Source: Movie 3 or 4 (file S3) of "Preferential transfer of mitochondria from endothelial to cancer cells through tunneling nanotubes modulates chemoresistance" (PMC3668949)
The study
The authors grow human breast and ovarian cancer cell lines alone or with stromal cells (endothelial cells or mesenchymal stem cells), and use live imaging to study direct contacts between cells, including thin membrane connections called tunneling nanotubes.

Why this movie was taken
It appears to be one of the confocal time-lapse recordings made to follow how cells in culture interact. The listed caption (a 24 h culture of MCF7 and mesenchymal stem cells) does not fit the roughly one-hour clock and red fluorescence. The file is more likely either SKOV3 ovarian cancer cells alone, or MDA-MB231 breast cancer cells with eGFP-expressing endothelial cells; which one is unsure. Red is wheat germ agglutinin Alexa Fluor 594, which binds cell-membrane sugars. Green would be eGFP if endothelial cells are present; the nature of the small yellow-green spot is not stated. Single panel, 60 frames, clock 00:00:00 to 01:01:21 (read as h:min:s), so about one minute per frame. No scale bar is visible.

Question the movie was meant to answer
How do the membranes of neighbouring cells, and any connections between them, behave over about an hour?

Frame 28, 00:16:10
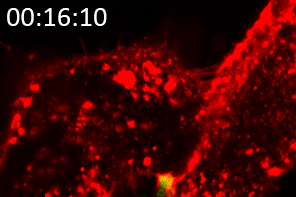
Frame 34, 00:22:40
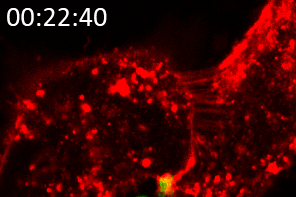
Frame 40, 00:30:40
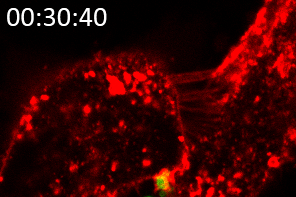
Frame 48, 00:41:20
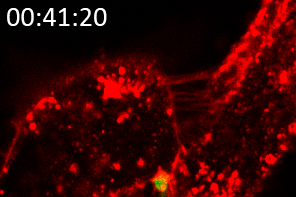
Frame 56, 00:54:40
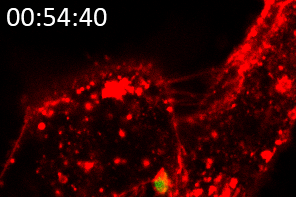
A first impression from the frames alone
A broad contact unzips into a ladder of many near-parallel strands that then coarsen but do not all break. Seen: a dark slit opens at the top of the border near frame 26. By frames 33-34 a series of roughly parallel, similarly spaced strands spans the zone. The top ones draw together into a bundle (frames 36-48), and two strands are distinguishable there at the end. Known: membrane tethers can slide and zip together under tension, and nanotubes can form when touching cells move apart. Inference: adhesion sites may be arranged at intervals along the contact, each pulling out one tether, with lateral merging setting the final number. That would make contact loosening a route to many parallel bridges at once, not one nanotube at a time. The background does not explain the order and spacing.

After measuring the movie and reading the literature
Parting cancer cells draw out several parallel strands
In one filmed contact between two ovarian cancer cells, several roughly parallel membrane strands appear as the contact opens, and the main ones hold their places for about 20 minutes; the source paper already shows and labels these strands.

What could not be tested comes first: with one focal plane and one membrane dye, this movie cannot say whether strands start at adhesion spots, hang free or lie on the glass. All numbers below come from one contact.

Two cells share a broad border. Over about 24 minutes the left cell's margin pulls back about 35 pixels and stops, while its neighbour moves little until late. A slit opens at the free end, and strands then bridge the zone. The upper strands are real: texture there is more oriented (0.48-0.83 from frame 36) than in control areas (0.03-0.44) or in the same place before opening (0.15-0.37). The lower fan does not pass that test (0.05-0.49) and is seen by eye only.

Two parts of the first reader's description fail or weaken. Even spacing is not supported: 28 of 29 frames fit random placement with a minimum gap, though so few strands give little power. Coarsening is weak: peak counts fall from nine to mostly four or five, but they dip to three and recover, and one late peak is the neighbour's edge. Four main strands hold position within a few pixels from frame 40 to 54. At the top, two peaks become one and the band narrows from about 10 to 5.5 pixels, but it measured 3 pixels at frame 33, when one peak dominated. Its relative brightness is roughly kept to frame 48, then halves. Condensing lamella, zipping tubes, loss and focus change all remain possible.

The best-supported cause is ordinary dislodgement, a retracting margin leaving strands where the cells still hold (about 70%). A comparable array forms in 1 of 3 other movies opened, S5, without clear coarsening, and the paper prints it in Figure 2D. S4 gives one strand; S6 starts with one in place.

The event is already in the paper. Its text gives adhesion, separation, tubes and rupture as the main sequence, and the SKOV3 panel of Figure S1A appears to show these same cells and ladder, labelled as nanotubes. Captions seem shifted by one file, so this is most likely SKOV3 alone. By eye from that scale bar the bridges are about 3 micrometres long, against a mean of 14.85 in MDA-MB-231. A review lists dislodgement as a standard route; N-cadherin-linked bundles are known at finer scale.

What is left unprinted is a time course of strand number and a narrowing top band in one contact: weak evidence, low interest.

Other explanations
1. Ridges or folds of one thin lamella that perforates (about 10% for the whole ladder; about 30% for the top band alone). FOR: a plateau of 60-75 grey levels between the two top peaks, above the dark gap of 15-30. AGAINST: the middle strands are separated by valleys of 15-32 grey levels. One plane cannot exclude it.
2. Retraction fibres held on the substrate rather than on the neighbour (about 15%). FOR: the lower faint strands fan out over an area with the neighbour's puncta. AGAINST: upper strands reach the neighbour's bright edge; the paper's z-sections show free-hanging tubes, but in OVCAR3 and endothelial cells, not in this contact. Untested here.
3. Filopodia grown across the gap (about 3%). AGAINST: by eye, no tips cross the gap; 30-100 s steps could miss fast growth.
4. Focus or scan-line artefact (about 2%). AGAINST: local, tilted at the top, lasts over 25 frames, above control boxes from frame 36.

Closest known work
Nearest: PMC3668949 (source, opened): same ladder (Fig. S1A) and same sequence in text; left over: strand positions and number with time.
PMC13237313 (review, opened): names cell dislodgement as one of two standard routes and describes N-cadherin bundling; no ladder or spacing in the passages read.
PMC6341166 (opened): apparent single TNTs are bundles of parallel tubes linked by N-cadherin threads; neuronal cells, cryo-EM, 8-200 nm spacing against about 0.3-2 um here.
PMC5591308 (opened): MDA-MB-231 form multiple nanotubes, mean 14.85 um, and others touching the glass; no contact-opening sequence in the passages read.
PMC9806176 (opened): an 'array of TNTs' in urothelial cancer cells; no time course of opening in the passages read.
PMC13232226 (opened): TNTs and retraction fibres are hard to tell apart.
Other search hits were read as openings only.

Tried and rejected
Near-half versus far-half profile correlation as a strand detector: control regions scored as high as the ladder (to 0.86), so it was dropped for orientation coherence. Single-frame peak counts include border signal near y=140-150; three-frame averages used instead. Lower fan: coherence test failed to separate it from controls. Right-end anchor points: longitudinal kymographs too cluttered. Regular spacing: not supported. Border and S5 sampling lines were placed by hand.

